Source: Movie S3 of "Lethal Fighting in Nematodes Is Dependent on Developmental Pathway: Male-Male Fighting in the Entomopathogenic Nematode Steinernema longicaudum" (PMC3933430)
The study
The authors place adult males together in drops of wax moth (Galleria mellonella) haemolymph, watch how they behave towards each other, record their condition later, and test whether developmental history and social surroundings matter.

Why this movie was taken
It is one of four example clips of encounters between two adult males. It is plain light microscopy in colour, with no fluorescent marker or stain mentioned; the yellow-orange is the lit round field of view. One panel, 320 by 240 pixels. The clip opens with the encounter already under way. Experimental males were normally raised from the infective juvenile stage, alone in a drop, but the caption does not give the history of these two. The paper does not identify the small dark specks in the field. No clock or scale bar is visible in the frames supplied; frame interval and magnification are not stated for this clip.

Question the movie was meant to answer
How do two males behave towards each other during an encounter, and how do the posture, position and movement of each change over the clip?

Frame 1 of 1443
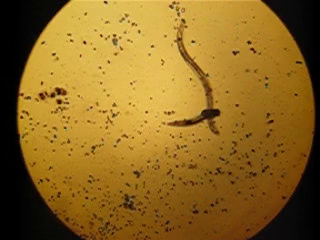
Two adult male *Steinernema longicaudum* are already locked together, one apparently coiled tightly around the other near one end of its body. The held male lies extended in a shallow S, with a short end protruding beyond the grip. The coiling male's free portion tapers away to the side, while the rest is bent into a compact band that looks dark, probably because several thicknesses of body overlap there.

A nematode moves by contracting longitudinal muscles against a pressurised body cavity and elastic cuticle, bending dorsally or ventrally. In nematodes with this mating style, a male curls his tail ventrally around a female and positions his copulatory spicules. The coil here is therefore probably made by the tail region, but neither spicules nor head-tail identity can be resolved. The same grip could serve a misdirected mating attempt or an attack that constricts a rival.

In nature these males mature inside an insect killed with the help of symbiotic bacteria, where they may compete for females; the haemolymph drop stands in for that host. The experiment asks how males treat each other, and whether development and social surroundings matter. One still cannot show whether the extended male is resisting, passive or injured, so its later bending and any release are what to watch.

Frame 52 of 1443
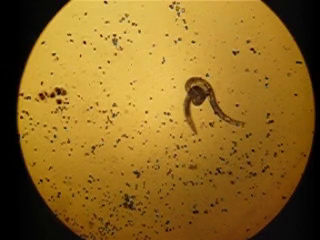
The held male is alive and thrashing, which rules out the passive or paralysed state left open earlier, yet the coiling male keeps his grip throughout. The held male's long free portion reverses its curve repeatedly, nearly regaining its opening posture at about frames 22 and 46, so a full stroke takes about 20 to 25 frames. It then folds sharply back so that it arches around the coil. Dorsal and ventral body-wall muscles are probably contracting alternately, as in swimming, but with one end anchored the bends swing the body about the grip instead of carrying it away.

The coiling male must hold a more sustained contraction to keep his loop closed, but he is not only an anchor. His free portion bows around frame 31, bends into a sharp elbow at frames 37 to 40 and is nearly straight again by 46, more than rigid turning with the pair would give, so his own muscles probably contribute, although drag could help. His coil is seen alternately as a narrow band and a rounder knot with a spiral inside, more likely because the pair rolls than because it loosens. The held male's short end shows beside the coil at frames 46 and 49 and is hidden by 52. Vigorous bending fits an escape attempt, but ordinary undulation under restraint would look similar.

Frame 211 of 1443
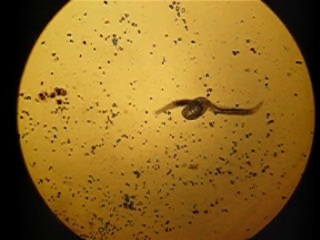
The coiling male keeps his grip while the struggle changes from vigorous bending to slow flexing. The sharp arch around the knot opens early, leaving the two free portions pointing in nearly opposite directions. After that, one free portion gradually uncurls from a hook into a straight taper, while the other dips and then lifts at its tip. The knot barely travels, so these bends produce almost no escape.

The coil now shows as an oval with curved lines inside, supporting the earlier idea of several overlapping body thicknesses. Muscle along its inner side is probably holding a sustained contraction, separate from the bending of the free ends. The held male may be pausing, tiring or mechanically limited by the squeeze; continued movement of both ends argues against complete paralysis of the pair, but injury cannot be judged. Because the bodies cannot be traced through the knot, the earlier assignment of each free end to a particular male should be treated as tentative.

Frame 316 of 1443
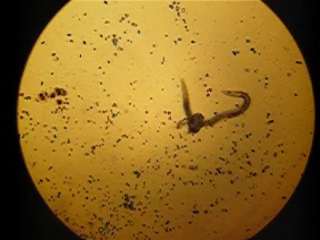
The struggle resumes after a near-still pause. The long free portion, probably the held male, bends one way at its tip, straightens, then bends the other way until it folds back in a hook. This reversal fits alternating dorsal and ventral muscle contraction, so the male still has strong motor control, arguing for an earlier pause rather than exhaustion.

The other free portion stays almost straight but swings up steeply from the knot, mostly between frames 281 and 299. Its owner, probably the coiling male, may be bending at the base, or the pair may be rolling together. Rolling is supported by the knot, which turns from an oval into a narrow, dark band like that in the first frame, then becomes compact again without opening.

A short, slender end now emerges on the side of the knot away from the hooked portion. It could be the held male's end, previously tucked in or hidden, which would strengthen the tentative assignment, but the coiler's own tip cannot be excluded. The grip holds, and neither mating nor injury is demonstrated.

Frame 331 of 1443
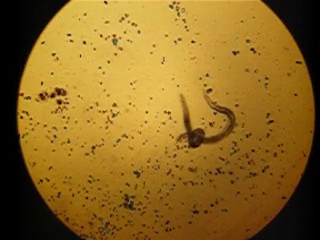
The long free male, probably the held one, sends a bend along his body toward the grip. The tight hook near his tip opens into a broad curve closer to the knot, while his tip takes up the opposite curve, already visible by frame 321. Contraction is therefore probably passing along his dorsal and ventral muscles in sequence. In other nematodes, forward-swimming waves run from head to tail, so this direction hints that the free end is his head and the gripped region lies further back. One bend is weak evidence, since backing would reverse the relation.

The knot shifts by about its own width, away from the free tips, and carries the other male's nearly straight free portion with it. The wave's reaction force may be pushing the whole pair, though the coiler could contribute. The knot stays compact and the short slender end still protrudes beside it, so this effort moves the pair without breaking the grip.

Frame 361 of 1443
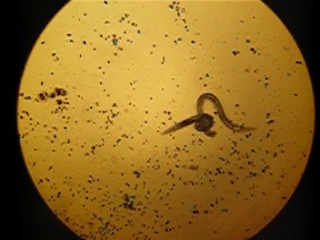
The held male sends a second bend from his free tip toward the grip. His broad curve opens, the tip turns the opposite way, and that new bend becomes an arch that moves close to the coil, as the tip reverses again. Repetition in the same direction strengthens the idea that alternating dorsal and ventral contractions are driving forward swimming, with the free end probably his head.

The pair rotates by roughly a quarter turn or more as the coiling male's free portion, the coil and both ends of the held male swing round together. The coiler stays nearly straight, so he is probably being turned by his opponent rather than steering. Seen edge-on, his coil crosses the held male as a dark band, with the long portion emerging on one side and the short end on the other. This makes the earlier tentative assignment much firmer. The band then becomes a disc, probably as the pair rolls, and the grip holds.

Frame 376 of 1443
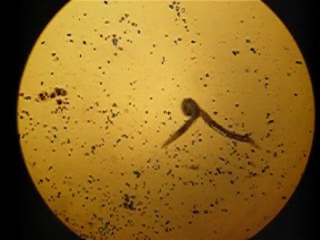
The held male's second bend completes its run into the grip and can be followed no further. His arch, open beside the coil at frame 361, flattens onto it by about frame 366, and his free portion then straightens into a shallow curve of the opposite sense. That shallower curve follows the arch toward the coil, and his tip flicks one way and swings back, so dorsal and ventral muscles are still alternating. Successive bends moving toward the grip fit the idea of head-to-tail swimming waves.

The coil is seen as a disc, then a dark band, then a disc again, now on the opposite side of where the two free portions meet. The pair has therefore probably rolled as the bend's force reached the anchored region. The coiler's free portion stays straight and only pivots, suggesting he is again being turned. The held male's short end disappears, more likely hidden than released. Part of the final disc may be his own bent body, so tightening by the coiler cannot be inferred. The males remain joined.

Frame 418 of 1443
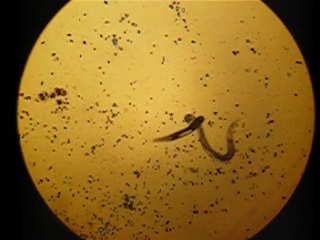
The held male completes roughly one undulation and starts another, and the grip withstands both. A bend forms near his free tip, moves up to the coil by frame 397 and gives way to the opposite bend, so that by frame 404 the pair nearly repeats its frame 376 posture. That regularity favours rhythmic swimming by alternating dorsal and ventral muscles over isolated jerks. The new bend then deepens into a U, and his tip begins to reverse again, so he shows no sign of weakening yet.

The coil turns edge-on, face-on and edge-on again as these bends develop, probably because they roll the pair. His short end reappears beyond the coil by frame 383, confirming that it had been hidden rather than released. It hooks by frame 390 and shows as a small curl at the end, perhaps from muscle activity past the grip, though foreshortening could contribute. The coiler's free portion stays nearly straight and pivots with the knot, which shifts only about its own width.

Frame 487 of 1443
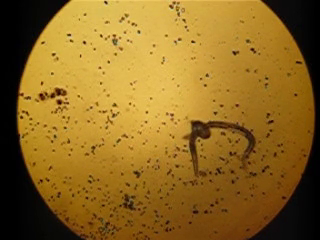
The held male keeps swimming against the grip, and the coiler neither loses hold nor visibly shifts it along the body. The held male's U opens by frame 429. His tip then hooks by frame 441, and this bend becomes a deep U closer to the coil by frame 453, another wave travelling toward the grip. It flattens into a nearly straight body by frame 475, then gives way to a broad arch in the opposite direction. Alternating dorsal and ventral contraction therefore remains strong.

At frames 441 and 475 his long portion and short end line up across the edge-on coil, the clearest support yet that one body passes through the other male's loop. The short end's curl straightens by frame 429, so that part may still bend actively, though rolling could contribute.

The coiler's nearly straight free portion swings through well over half a right angle in the same sense as his opponent's base, so the pair is probably turning together. The knot barely travels: the swimming effort mainly rotates the pair.

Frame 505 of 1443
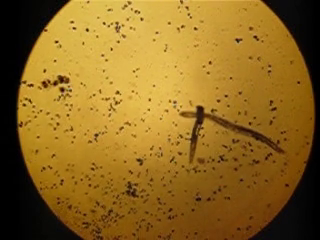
The held male lets his broad arch open quickly and passes through another straight phase while the coiler keeps his grip. The arch unbends mostly by frame 493 and, unlike several earlier bends, does not clearly travel to the coil. The muscles on its inner side probably relax as those opposite contract. He was just as straight near frame 475, between two deep bends, so these few frames fit the neutral part of a stroke as well as a true pause. His free portion looks short at frame 493 and longer by frame 502, so some bending is probably out of the focal plane. A shallow curve in the arch's original sense then returns near his tip, showing that he remains active.

The coil turns from a disc to a narrow band as the short end emerges fully opposite the long portion, again fitting one body threaded through a loop. Rolling could expose this end without any slipping through the grip. The coiler pivots only slightly, and the knot keeps its place among the surrounding specks: the straightening mainly rolls the pair and frees neither male.

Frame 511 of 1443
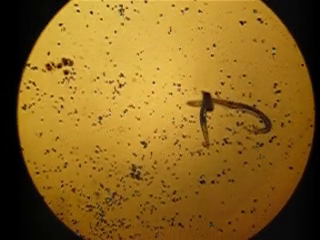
The held male bends hard again. The shallow curve near his free tip deepens through frame 507 into a hook, and by frame 511 the tip has folded back toward the coiler's side. This comes fewer than 30 frames after his tip hooked the same way near frame 484, so the straight phase between was part of his stroke rather than a loss of effort. The turn now lies further along his body from the tip, fitting another wave starting at the probable head and moving toward the grip. Muscles on the inside of the hook are probably contracting while those opposite lengthen, so he has not lost the ability to bend hard.

The coiler keeps his loop closed around the same place. His free portion pivots slightly toward the hook and takes on a gentle bow, perhaps from his own muscles, though drag or contact with the rounded particle at his tip could do the same. The band broadens a little, probably as the pair rolls. Most of the pair's apparent displacement is shared by the specks, so this bend has carried neither male far.

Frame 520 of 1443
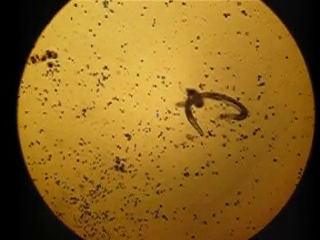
The held male drives his hook further along his body toward the grip, continuing the wave that began near his probable head. The folded-back stretch behind his tip lengthens and the turn moves closer to the coil, as expected if contraction on the inner side of the bend is passing along his body-wall muscles.

The coiler keeps hold but changes posture. His free portion swings toward the hook and bows more clearly near the coil, while his tip leaves the rounded particle behind. Contact with that particle therefore cannot explain the bow, contrary to one possibility I raised; his own muscles may be bending him, though rolling or drag could still contribute.

The coil broadens from a band into an oblique shape with a rounded lobe, while the held male's short end looks shorter and fainter. Both fit the pair rolling and that end tilting out of focus, rather than the loop loosening. Relative to the specks, the knot shifts only slightly.

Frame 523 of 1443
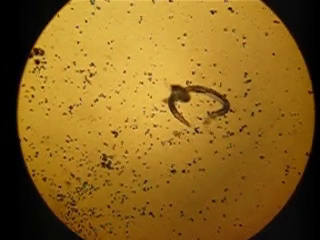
The held male keeps passing his bend toward the grip. The turn of his hook shifts about a body width closer to the coil, and the tight fold relaxes into a rounder curve as the stretch between coil and turn arches more. His folded-back end now slopes outward, with a faint, blurred tip that may be starting the opposite bend. That would fit the next alternation of dorsal and ventral contraction, but the tip is too out of focus to be sure.

The coiler's free portion swings a little further toward his opponent and its bow deepens, with the tip well clear of the surrounding particles. This strengthens the idea that his own muscles contribute, although it also looks slightly shorter, so tilting of the pair could account for part of the change.

His coil stays closed and appears broader, while the held male's short end shows less, as expected if the pair is still rolling. The knot moves almost exactly with the specks, so the males have gained essentially no ground.

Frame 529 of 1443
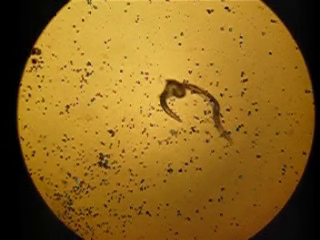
The held male now completes the reversal his blurred tip hinted at in the last note: his hook unfolds and the end of his body swings outward, away from the coiler. By frame 525 the stretch behind the tip has swung out of its fold, and by frame 528 it curves the opposite way, giving his free portion an S shape. The older bend is now shallower and lies closer to the coil. Two opposite bends in sequence along one body fit dorsal and ventral muscles contracting out of phase, as in a swimming wave passing from his probable head toward the grip.

The coiler keeps his loop closed and remains bowed near its base. The coil shows a paler centre and a rounded inner edge, while the held male's short end nearly disappears, probably because the pair is still rolling. Relative to the specks, the knot shifts only about half a body width, away from the free tips; this stroke may push the pair slightly, but frees neither male.

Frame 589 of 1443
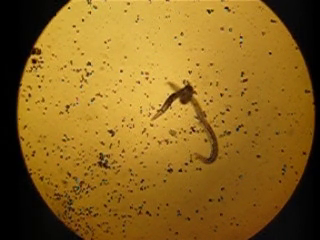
The held male keeps up a rhythmic swimming stroke, and the coiler's grip withstands it. His body is nearly straight at frame 539, then his tip hooks toward the coiler by 549 and folds back by 559. That bend moves nearer the coil by 569 as his tip reverses, his body almost straightens by 579, and a similar hook returns at 589. The hooks near 511, 549 and 589 are about 40 frames apart. They are as deep as before, but the opening thrash repeated every 20 to 25 frames, so his stroke has slowed by nearly half. Restraint, rolling, the squeeze or tiring could each slow it, and the frames do not separate them. The deep hooks favour one side, so one set of body-wall muscles may be pulling harder, though viewing angle or restraint could contribute.

Both males' free portions turn in the same sense, but the knot shifts only about a body width or two. The held male's short end reappears fully across the edge-on coil at frames 549 and 559, again fitting a body threaded through a loop. The coiler looks straight then and bent near the coil when it is face-on; his earlier bow may therefore owe more to rolling than to new muscle effort.

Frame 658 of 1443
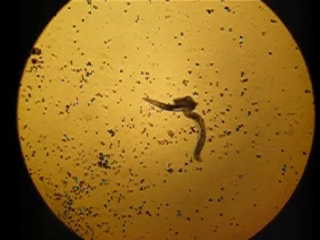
The held male's regular stroke lapses, then he bends again, with the coiler still holding on. His hook passes toward the coil by frame 601 as his tip reverses, but he is straight by 612. Apart from a mild outward turn of the tip at 623, he stays nearly straight through 647, and the deep hook expected around 629 does not appear. He then bends into a shallow S by 658, so this is not lasting paralysis. He may be pausing or tiring, but his shortened outline suggests some bending is out of the focal plane.

The pair turns over: the coil passes through an edge-on view at 612, with the short end projecting beyond it, and reappears as a ring on the opposite side. The coiler's bow reverses with it, still following the coil's curvature, which favours rolling over a new contraction. The ring's dark core could be the held body seen nearly end-on. By 658 the coil looks flattened, probably from tilting, and the knot has barely travelled.

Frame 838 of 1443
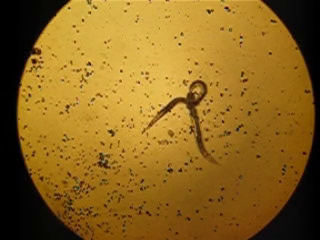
The held male's rhythmic swimming largely stops, while the coiler, for much of the struggle a stiff anchor, does most of the bending and the pair stays joined. The held male unbends from his S by frame 688 and stays nearly straight, apart from a slow outward turn of his tip at 808 that eases by 838. His earlier hooks recurred about every 40 frames, so their absence suggests much weaker output. He may be tiring, pausing or affected by the squeeze, but the tip movement argues against complete paralysis.

The coiler's free portion curves toward his opponent from frame 718, hooks deeply by 778, then opens. The particles and knot hardly move, so his own muscles probably drive this.

His coil, now face-on, is a ring whose dark core moves from inside it at 688 to its rim by 838, leaving a clear interior through which the background specks show. The earlier face-on coil looked filled. If the core is the held body seen end-on, the ring no longer closes tightly on it, so the grip has probably loosened or slipped, though tilting contributes. The bodies still meet at the crossing, and no separation is visible.

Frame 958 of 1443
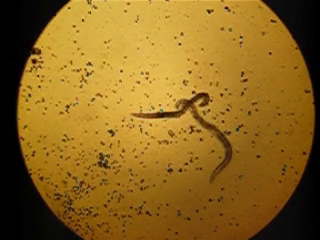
The held male resumes deep bending while the coiler's closed ring opens into a hook, so that grip is failing. The held male's tip folds through the focal plane by about frame 850, then his body lengthens into view from frame 880. A bend near the tip shifts toward the grip by frame 938 and gives way to the opposite arch by 958. Alternating dorsal and ventral contraction has returned, making lasting paralysis an unlikely reason for the lull.

The coiler's ring shows a gap by about frame 874 and is a plain open hook, with nothing inside, by 916, perhaps as muscle along its inner side relaxes, though tilting contributes. His free portion straightens and swings away from his opponent, mostly between frames 898 and 918.

The dark core stands outside the ring by frame 850, and from about 880 it resolves as the held male's own curled end, bent around the coiler's body at the crossing. Each male now ends in a curl, and both curls are probably tails: males described in another *Steinernema* species have a ventrally curved hind end (PMC9676676). The hold that remains is therefore mainly the held male's curl around the coiler, the reverse of the one-sided loop seen earlier. Whether he gripped from the start is hidden in the knot. They still touch, so release is not shown.

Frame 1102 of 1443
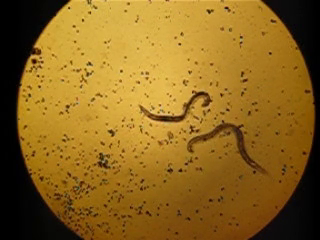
The males separate, and they come apart in very different states. The vigorous swimmer's curled end, the last hold between them, straightens and slips off his opponent by frame 1006, lies across him again at 1030, last touches near 1066 and is clear by 1078. Deep bends keep alternating along his body, but slowly: his free tip reaches the same extreme near frames 922, 985 and 1055, so a stroke takes about 65 to 70 frames, against about 40 before the lull. His strokes may have pulled him loose, but his own curl relaxing would also release the pair.

Once off his opponent, his end closes into a tight ring, first near 1012 and again at 1078, then opens to a small hook by 1102, so he coils it with no body inside. This is probably his male tail. In companion clips of the study, males curl their tails into similar empty rings before any grip, so the rings alone do not show who gripped. The earlier curl around his opponent is better evidence that he held on too.

The other male stays behind. His free tip lifts slightly by about 1030, then he holds an almost fixed S with one end hooked. He may be weakened, injured or resting; that early movement argues against complete paralysis, and death is not shown.

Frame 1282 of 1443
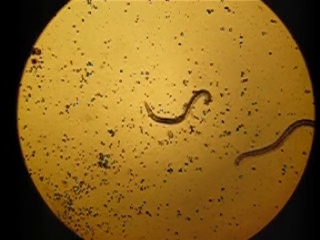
The freed male swims away while his opponent stays behind, so the encounter ends in an unequal state. He does not leave at once: until about frame 1162 he bends almost on the spot, with his tail within one to three body widths of his opponent, then he gains ground. His tapered end leads and his curled end trails, which strongly supports the earlier head and tail assignment. His alternating bends, which mainly turned the pair while they were joined, now carry him forward, and his head reaches the edge of the field by about 1252. He makes no clear attempt to grip again.

His tail closes into a tight ring at frames 1192 and 1252 and opens between and after. It always curls to the same side, with nothing inside, as expected of strong ventral muscle contraction. Males in companion clips do this before any grip, so swimming bends adding to the natural tail curve are explanation enough.

The other male keeps his hooked end nearly unchanged. His tapered end, probably his head, stays still until about frame 1180, then lifts slowly and his S deepens while neighbouring specks stay put. Passive recoil should have been fastest just after release, so a late start favours weak muscle activity. He is probably impaired or resting; injury and death remain unproven.

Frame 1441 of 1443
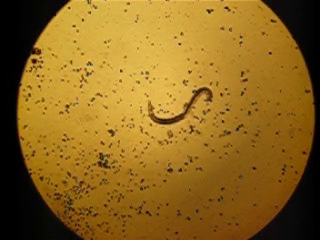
The freed male swims out of view, leaving his former opponent nearly motionless where they parted. The swimmer's trailing body alternates in curvature as he goes, and his tail passes the edge between frames 1361 and 1388, so his dorsal and ventral muscles still drive effective forward swimming. His tail keeps only a small, open hook here, which suggests that the earlier tight rings were intermittent contractions rather than a fixed spasm. He does not return before the clip ends.

The male left behind sends no travelling bend along his body. His tapered end, probably his head, keeps tilting slowly upright until about frame 1375 and then stays almost still, while his S deepens slightly and neighbouring specks keep their places. A lift that begins long after release, runs at a steady pace and then stops fits weak contraction near his head better than passive recoil of cuticle and pressurised body, so he is probably alive here, though this is not proof. The hind part and hook take almost no part. The unequal outcome fits a damaging fight better than a harmless mating mistake, but injury and his later fate are unresolved here.

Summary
Two male nematodes move and grip mainly with body-wall muscle, working against pressurised body fluid and an elastic cuticle. Alternating dorsal and ventral contraction makes swimming waves, while sustained contraction on one side makes a coil; in *C. elegans*, male-specific tail muscles add to ventral tail curling (PMC2715377). The males start locked together (frame 1). One male, later the swimmer, sends bends from his probable head toward the grip. They mainly turn and roll the pair. His stroke slows from about 20–25 frames (1–46) to about 40 (511–589), lapses around 612–647, and largely stops from 688 to 838, while the other male's free portion bends deeply near 778. The other male's ring clears inside and opens into a hook (874–916), leaving the swimmer's own curl as the visible hold. Deep but slower strokes return, about 65–70 frames each (922–1055), and the pair separates between about 1006 and 1078. The swimmer lingers beside his opponent until about 1162, then swims off, his tail leaving the field by 1388. The other male stays in an S; his probable head end lifts slowly from about 1180 to 1375 and then stops.

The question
The movie answers this largely. It shows prolonged coiling contact (1, 361, 511), vigorous bending by one male with little travel, weaker activity and a change in who bends (688–838), opening of the first coil (874–916), release (1006–1078) and an unequal end: one swims away (1282), the other stays nearly still (1441). Who held whom seems to change. Early on, the left-behind male's coil looks wrapped around the swimmer near the swimmer's tail; from about 880 the swimmer's tail is curled around the other's body. That fits a counter-grip by the male first held, though the knot hides when it began. Companion clips, described by their authors as fights, show one male wrapping his tail around another, who then loses movement, so an attack is more likely than misdirected mating. Spicules, wounds and death are not resolved here.

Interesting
1. The left-behind male opens his coil (874–916) before the swimmer lets go (1006). The clearing of the ring is clear; that he lost the contest by losing this grip is a guess. Tracing both bodies through the knot, with males marked differently and viewed from two sides, would show when each tail closed.

2. The swimmer's bends stay deep while his stroke slows from about 20–25 to 40 and then 65–70 frames, with a lull between. Tiring, the squeeze or mechanical load could each slow it; in *C. elegans*, higher external resistance lowers bending frequency (PMC4277086). I am moderately confident, because tilting hid some bends. Compare tethered but unopposed males and follow recovery after release.

3. The left-behind male bends deeply near 778 but after release only his probable head end moves, slowly and after a delay. He may have been impaired behind the head, as in companion clips where losers keep only weak anterior movement. Confidence is moderate. Test by touching each end after release, following him for hours, and examining the cuticle and internal organs at the gripped site.

